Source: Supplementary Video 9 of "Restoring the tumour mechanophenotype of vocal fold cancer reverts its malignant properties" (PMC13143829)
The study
The authors compare cell lines derived from patients with early (T1, vocal fold still mobile) and advanced (T3, vocal fold immobile) vocal fold cancer, and test how adhesion, matrix stiffness and mechanical stimulation affect their behaviour.

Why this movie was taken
It is one of a set filming T1 and T3 cells on soft hydrogel, stiff hydrogel or plastic, with different matrix coatings. Here T1 cells (UT-SCC-11, human glottic laryngeal cancer) were seeded as single cells on a 50-kPa hydrogel, the stiffest gel in this assay, coated with growth-factor-reduced Matrigel (mainly laminin and collagen IV). No drug treatment is given. Single panel, label-free greyscale transmitted-light imaging with no fluorescent marker. Incucyte ZOOM, ×10; the caption gives one image every 2 h for 116 h (the methods say 96 h). No clock or scale bar is visible in the frames supplied, and the file may hold fewer distinct images than that interval implies, so the time per frame is uncertain.

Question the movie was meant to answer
How do T1 cells behave on a stiff, Matrigel-coated substrate over several days, and does the area they cover change?

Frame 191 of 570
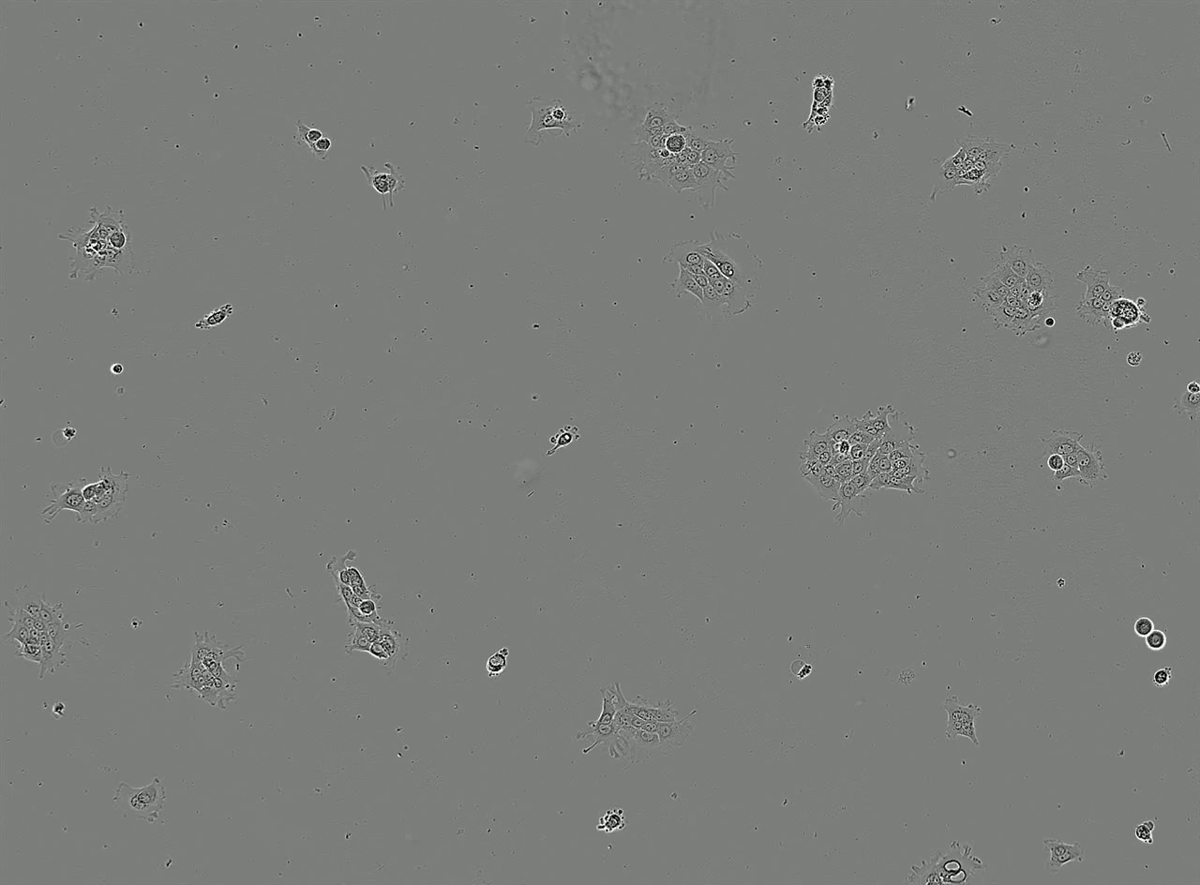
These are glottic carcinoma cells, an epithelial line from an early tumour, and their behaviour depends on two kinds of attachment. In epithelia generally, integrins bind laminin and collagen IV and couple them to actin, so a stiff gel that resists pulling favours spreading, while cadherin junctions hold neighbours together. The movie asks how that balance plays out over days on 50-kPa gel: the covered area can grow through spreading, migration or division, and shrink through retraction, detachment or death.

About a third of the way into the file, the cells seeded singly are already mostly in cohesive islands, from a few cells to more than twenty in the largest. Division, aggregation or both could have built them; one frame cannot tell. Cells within islands are thin enough to show nuclei and nucleoli and abut without obvious gaps, whereas free edges carry ragged lamellae and spiky protrusions, so the matrix is supporting adhesion and probably traction. Some cells are rounded and refractile on or beside islands, and could be mitotic, loosely attached or dying. Granular, blebbed clumps look more like dying cells. Most of the gel is still bare, leaving ample room to expand.

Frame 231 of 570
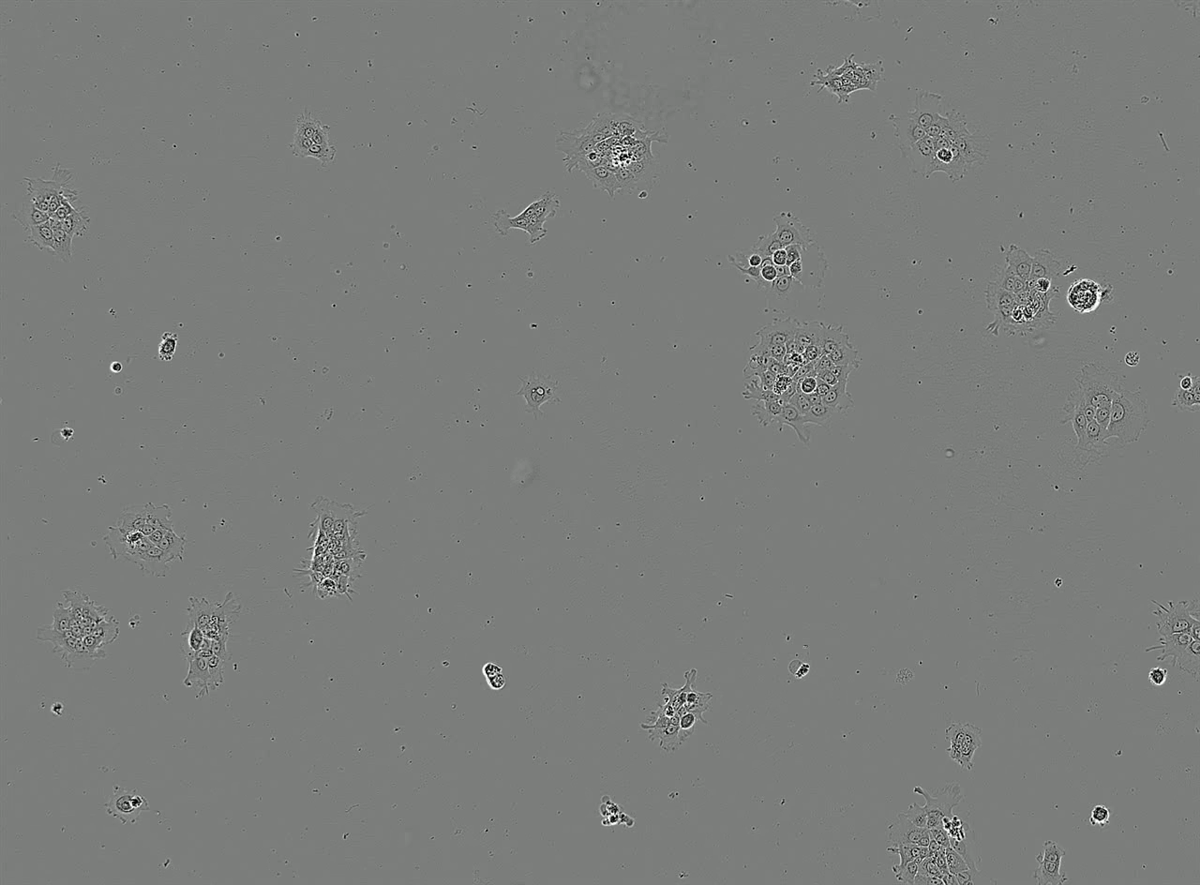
The islands are crawling as intact groups, so cadherin-type adhesion probably holds while integrin-actin traction at their edges carries the sheet. The largest island has moved about four-fifths of its own width and become rounder, nearing a smaller island that moved too. Debris nearby stayed put, so this is migration rather than stage drift. Size is no requirement: a cluster of about four cells at upper left travels further than the largest island, and the lone mid-field cell moves about its own length. Shape changes within groups are just as marked: the elongated double cluster has consolidated into one compact block.

Division is visible early on. At upper left, two rounded cells lying side by side become four small, flat cells within one imaging step, most simply two mitoses finishing almost together, and the island then stays at four. The right-hand group that held a rounded cell likewise becomes entirely flat and ends with broad lamellae. In contrast, the flat cells beside the granular clump are no longer visible and the clump becomes a tight ball, suggesting they retracted or were drawn into it.

My earlier reading of blebbed clumps as dying was too strong: one near the top edge and a single mid-field cell have since flattened.

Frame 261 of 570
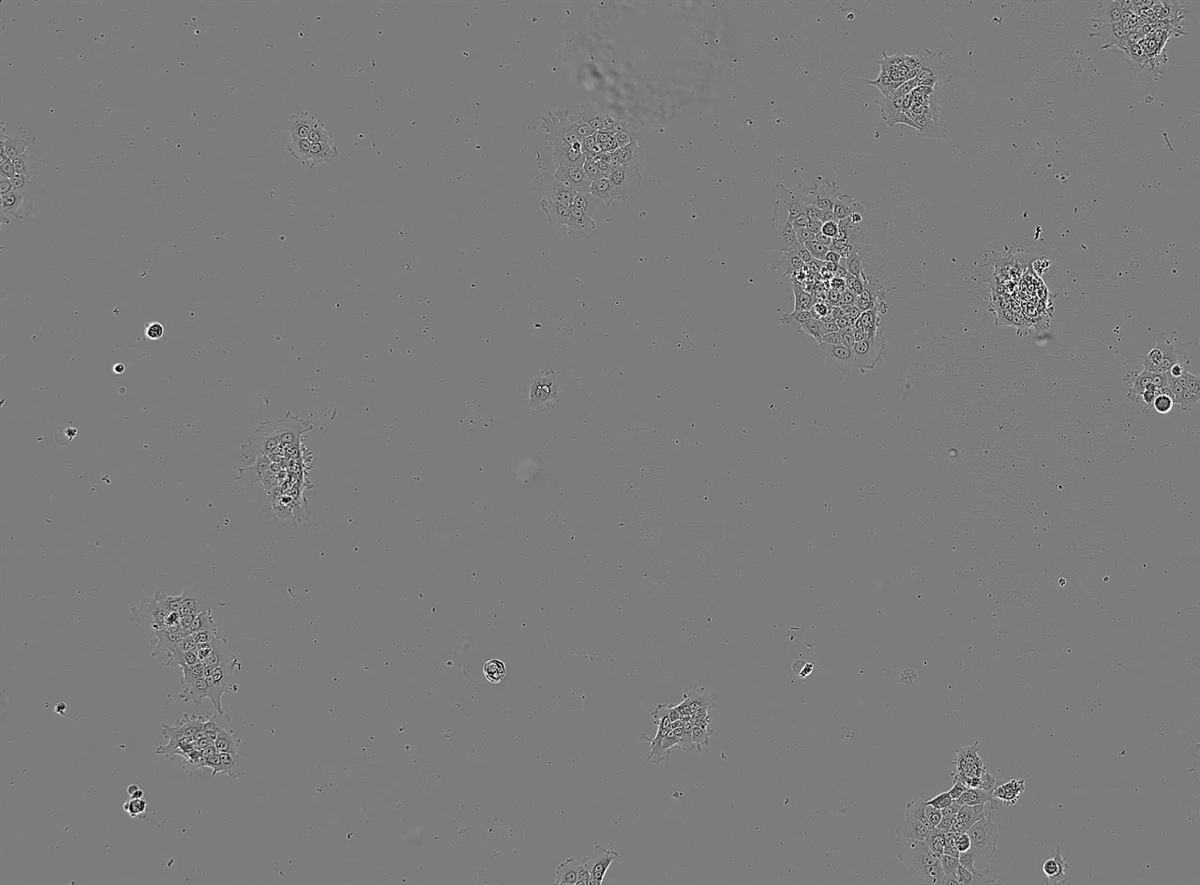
Islands are now fusing, so coalescence, not division alone, is building the larger colonies. The largest island and its smaller neighbour meet edge to edge, join, then lengthen into one sheet whose seam is no longer obvious. At least three other pairs merge, including two islands at the lower left. Their lamellae probably make first contact and new cadherin junctions then lock them together. Whether islands sense each other or simply collide cannot be told here. Over these hours the mid-field cell and the upper-left island of four cells barely move, so crawling is not uniform, whatever the group size.

Adhesion also proves reversible. The lower-left group balls up, then respreads and crawls toward the newly merged pair. The tight granular clump on the right attaches to the neighbouring island and is taken in, so at least part of it was probably viable rather than dying. That combined colony ends compact, covering little more gel than the original island: fusion gathers cells without necessarily adding covered area. Rounded cells persist within several islands, but no division is resolved here.

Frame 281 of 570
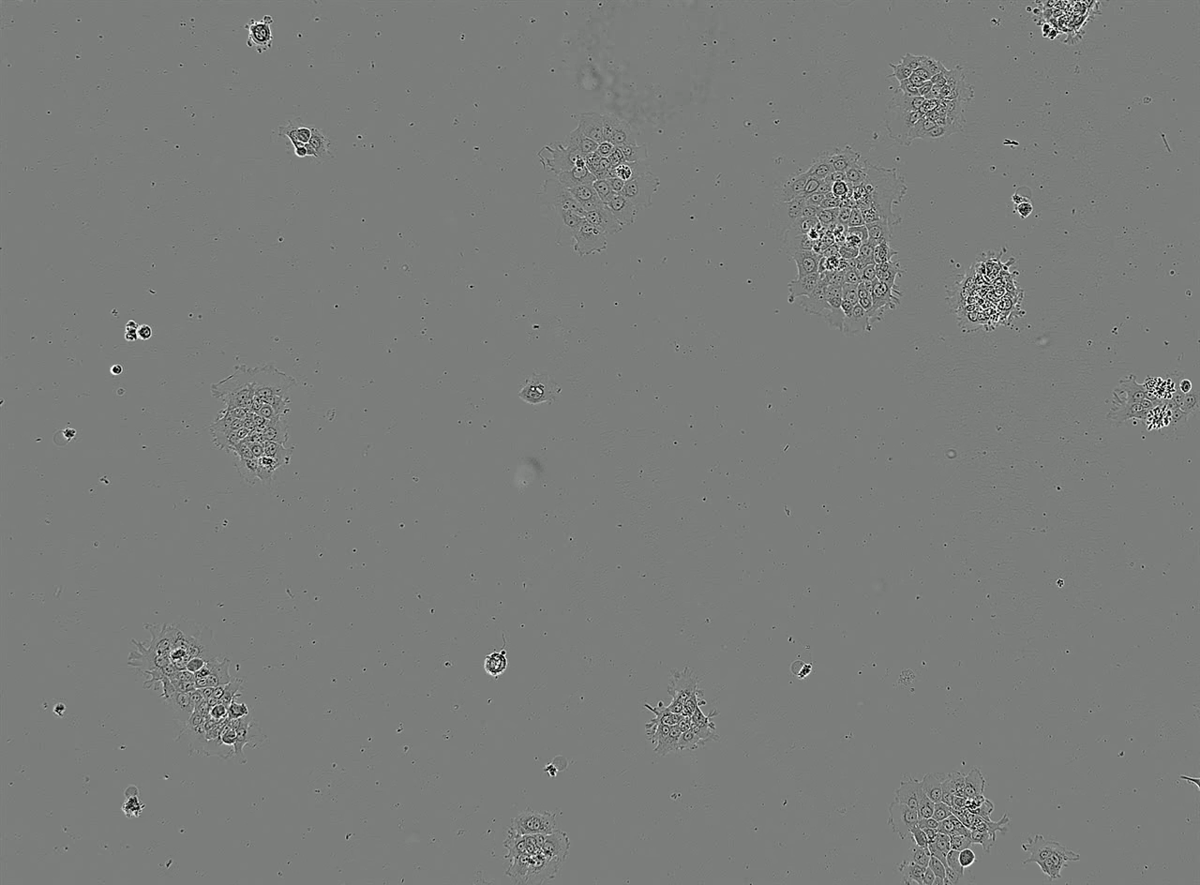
Fusion continues, while rounding at the right margin has no clear outcome yet. In that colony a smooth, rounded cell breaks up into a blebbed, rosette-like mass, then a second rounded cell follows, while the flat neighbours stay attached. Apoptosis with extrusion from the sheet would give this order, but rounded and dividing cells can also bleb strongly, and some blebbed clumps here have respread before.

Elsewhere adhesion wins. The respread lower-left group touches the neighbouring chain and joins it as one colony; the lower-right colony absorbs its clump, and the isolated cell beside it flattens. The largest island broadens with wide, thin lamellae, probably Rac- and actin-driven spreading on the stiff gel, and the left-hand group spreads likewise as it crawls.

The upper-left island of four cells draws in for a different reason: at least one cell rounds into a large, smooth sphere and a smaller round body appears beside it, most likely entry into mitosis, because all four were flat just before. The top-right colony also contracts.

Covered area thus reflects opposing local changes, leaving the total almost unchanged, and islands crossing the field edge would bias any measurement.

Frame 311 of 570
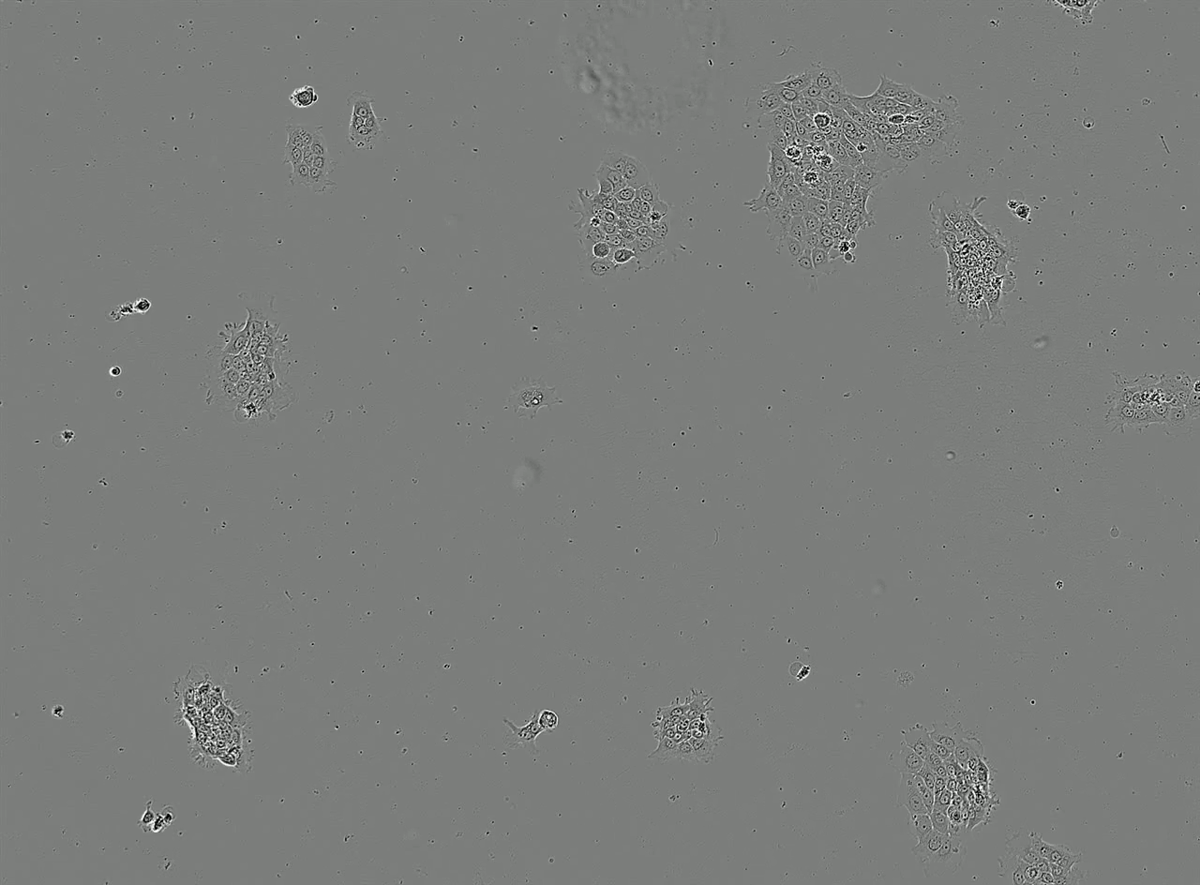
The colonies keep coalescing, and the largest pair shows how. The top-right colony and the largest island creep toward each other, touch through a thin lamellar bridge, then broaden that contact into one sheet with a taut, concave edge on either side. Such arcs suggest actomyosin tension, presumably carried across new cadherin junctions.

Proliferation is clear in the upper-left island. Its rounded cells give a round pair beside flat neighbours, then six and finally about eight flat nuclei, with no other group touching it, so four cells have doubled by division. At the right margin the lower blebbed mass is gone after one imaging step and two flat nuclei lie about where it was, so respreading, perhaps after mitosis, fits at least as well as death; the other mass dwindles more slowly.

Contraction is again reversible: the compact colony on the right loosens and lengthens with broad lamellae, gaining about half its area, whereas the lower-left colony, still spread until late, abruptly shrinks into a dense mass. The long-static round body at lower centre looks double, then releases flat cells with about two nuclei beside a part that stays round; division or a respreading clump could do this.

Groups also leave through the bottom edge and enter from the top, so covered area here partly reflects traffic.

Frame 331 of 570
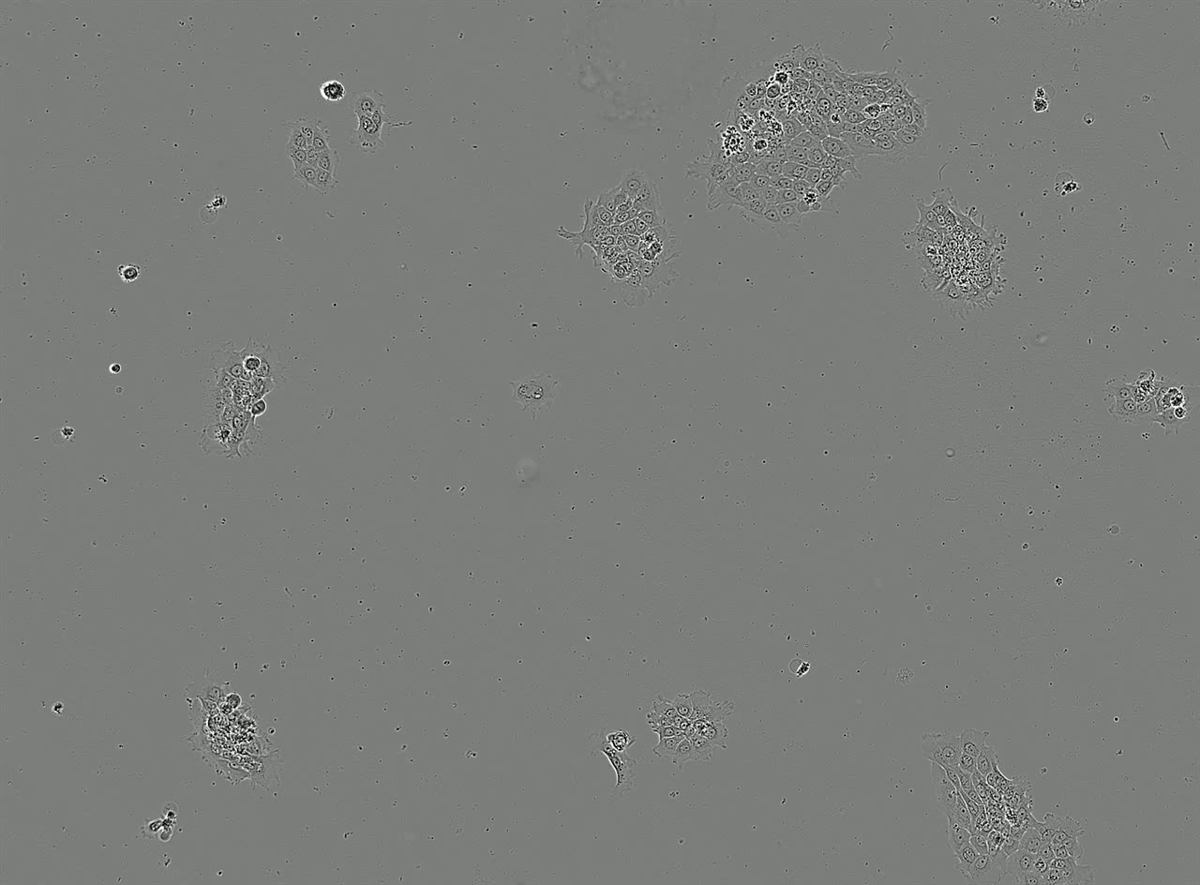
The newly fused colony is now behaving as one tissue, pulling itself into a rounder shape. Its lower arm shortens, the whole sheet shifts toward the central colony, and the deep notch between the former partners grows shallower, as expected if edge tension and cell rearrangement smooth a cohesive sheet. Rounded cells and a blebbed cluster gather along its advancing left side while flat neighbours remain joined; crowding, mitosis or death could each explain them.

The lower-right colony crawls down to meet the group at the bottom edge, another probable fusion. The central colony sends out a broad lamella with spikes, and the lower-left mass regains lamellae at its margins. The right-hand colony keeps roughly its area, staying spread behind spiky edges, while the right-margin group again rounds up, leaving fewer flat cells.

Very small groups crawl too: the lower-centre cluster, flat cells still carrying their round companion, travels more than its own length and now sits just beside the neighbouring colony, though contact is not clear. The upper-left island of about eight cells, by contrast, stays in place.

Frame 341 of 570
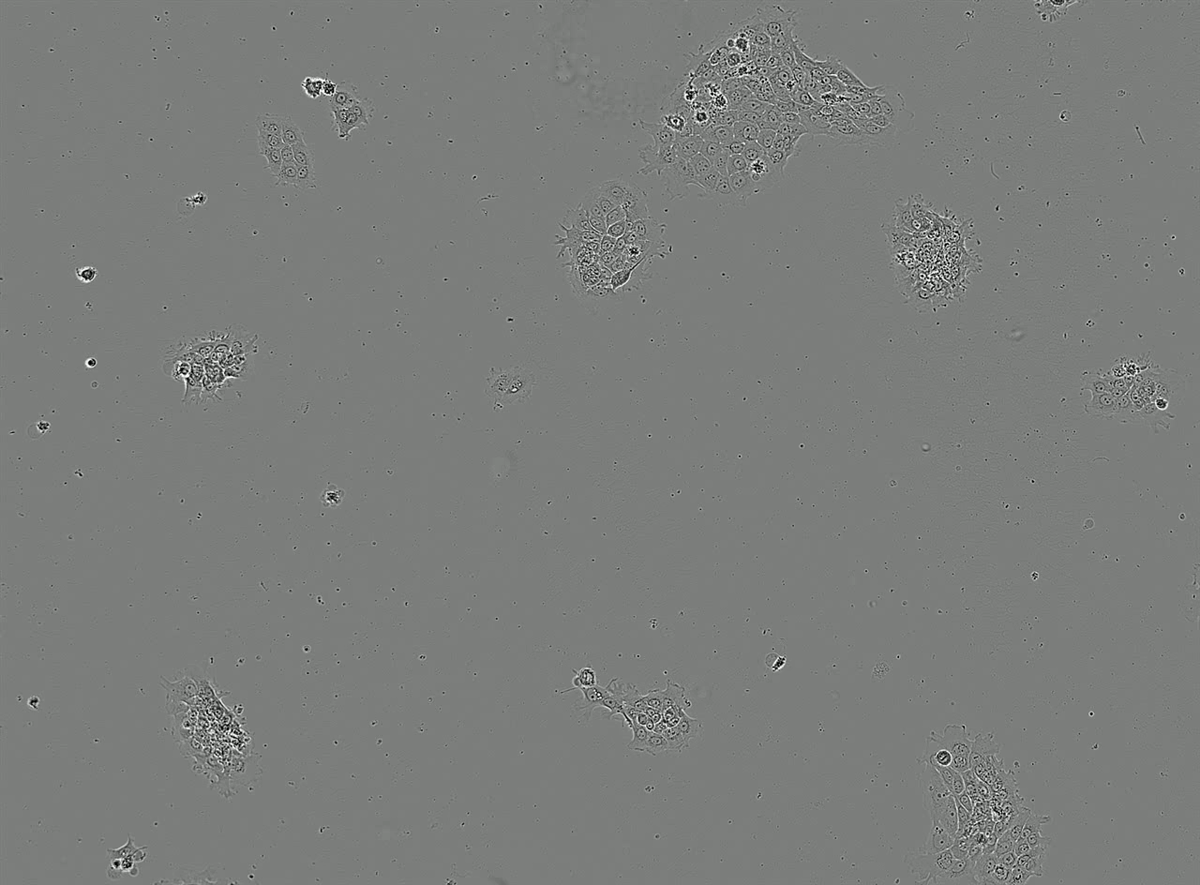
Opposing pulls within the fused colony now stretch it, so the rounding I described has not been sustained. Allowing for a small shared frame shift, its main body advances up and away from the right arm, which stays almost in place; the link narrows and its concave edges deepen. The junctions hold, probably passing traction from the leading cells to anchored ones behind.

The lower-centre cluster makes clear contact with its neighbour, its flat cells bridging to the colony while its companion stays round. The lower-right groups now look continuous, and a smooth round cell at their upper edge could be mitotic. The central colony withdraws its long spikes and rounds up, the left-hand colony shortens sharply, and the right-margin group respreads.

Loosely held cells come and go: two upper-right clumps vanish, probably detached, and one appears mid-left. At upper left, a bright round cell becomes two granular bodies touching the small island, either division or apoptotic fragmentation.

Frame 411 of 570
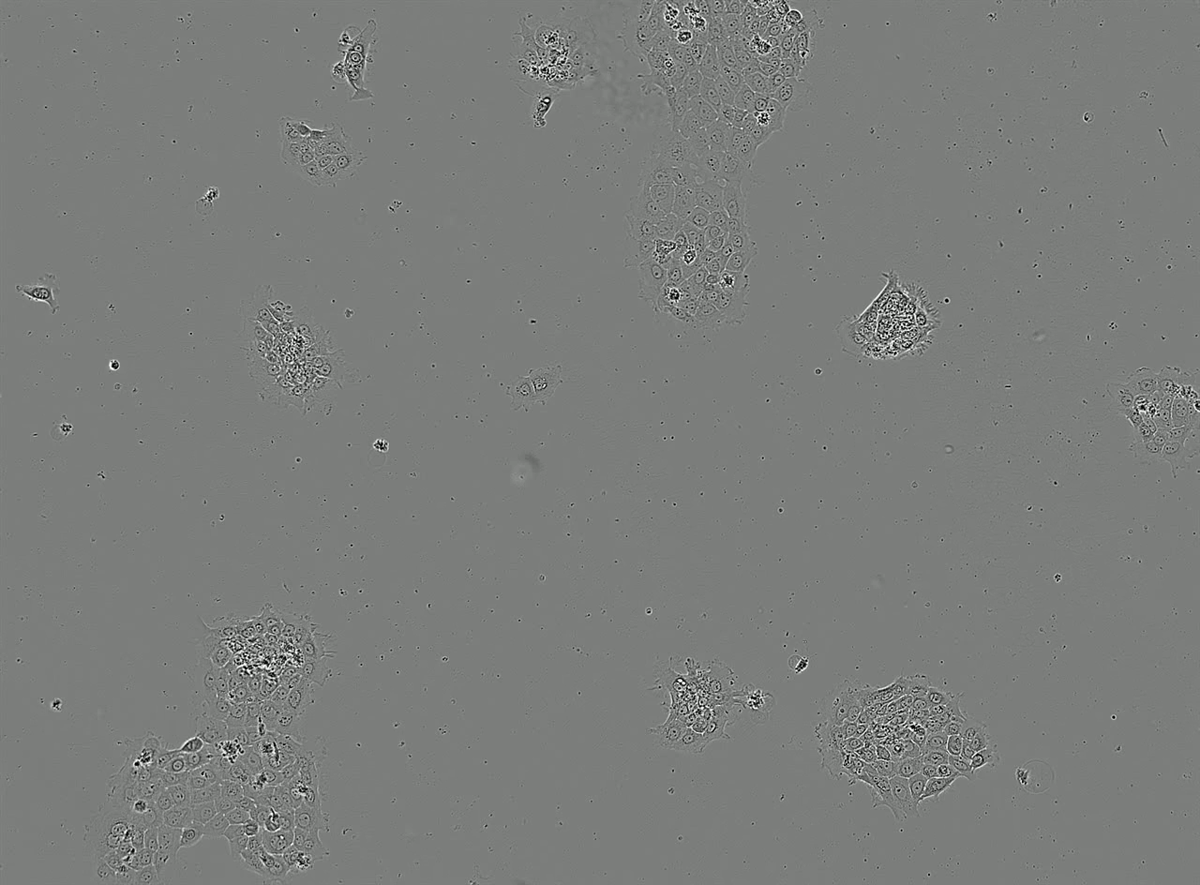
Fusion has continued: the central colony and the largest sheet meet, bridge around a small remaining hole, then close it to form one tall strip that runs off the top edge. Its thin, broadly spread cells abut across the former gap, and new junctions probably lock the two together. The right arm shortens and broadens until the main sheet takes it in, so the stretched link held and the tissue pulled itself together.

Division continues in the isolated upper-left island. One of its eight cells rounds up with a dark central bar, probably a metaphase plate, and is flat one step later with nine nuclei in the island; another then gives a round pair. It ends with about twelve cells and has barely moved, so this is growth.

The lower-left colony respreads and joins a large group that came in through the bottom edge, so much of the local gain is immigration. The lower-right groups consolidate into one oval island, completing that fusion. The right-hand colony pulls tight behind a taut concave edge, probably through actomyosin contraction, and the left-hand colony contracts before respreading.

Beyond a small shared frame shift, the mid-field pair stays put, while the round cell on the left becomes a spread, polarised form at the field edge. The granular group at the top crawled in over that edge.

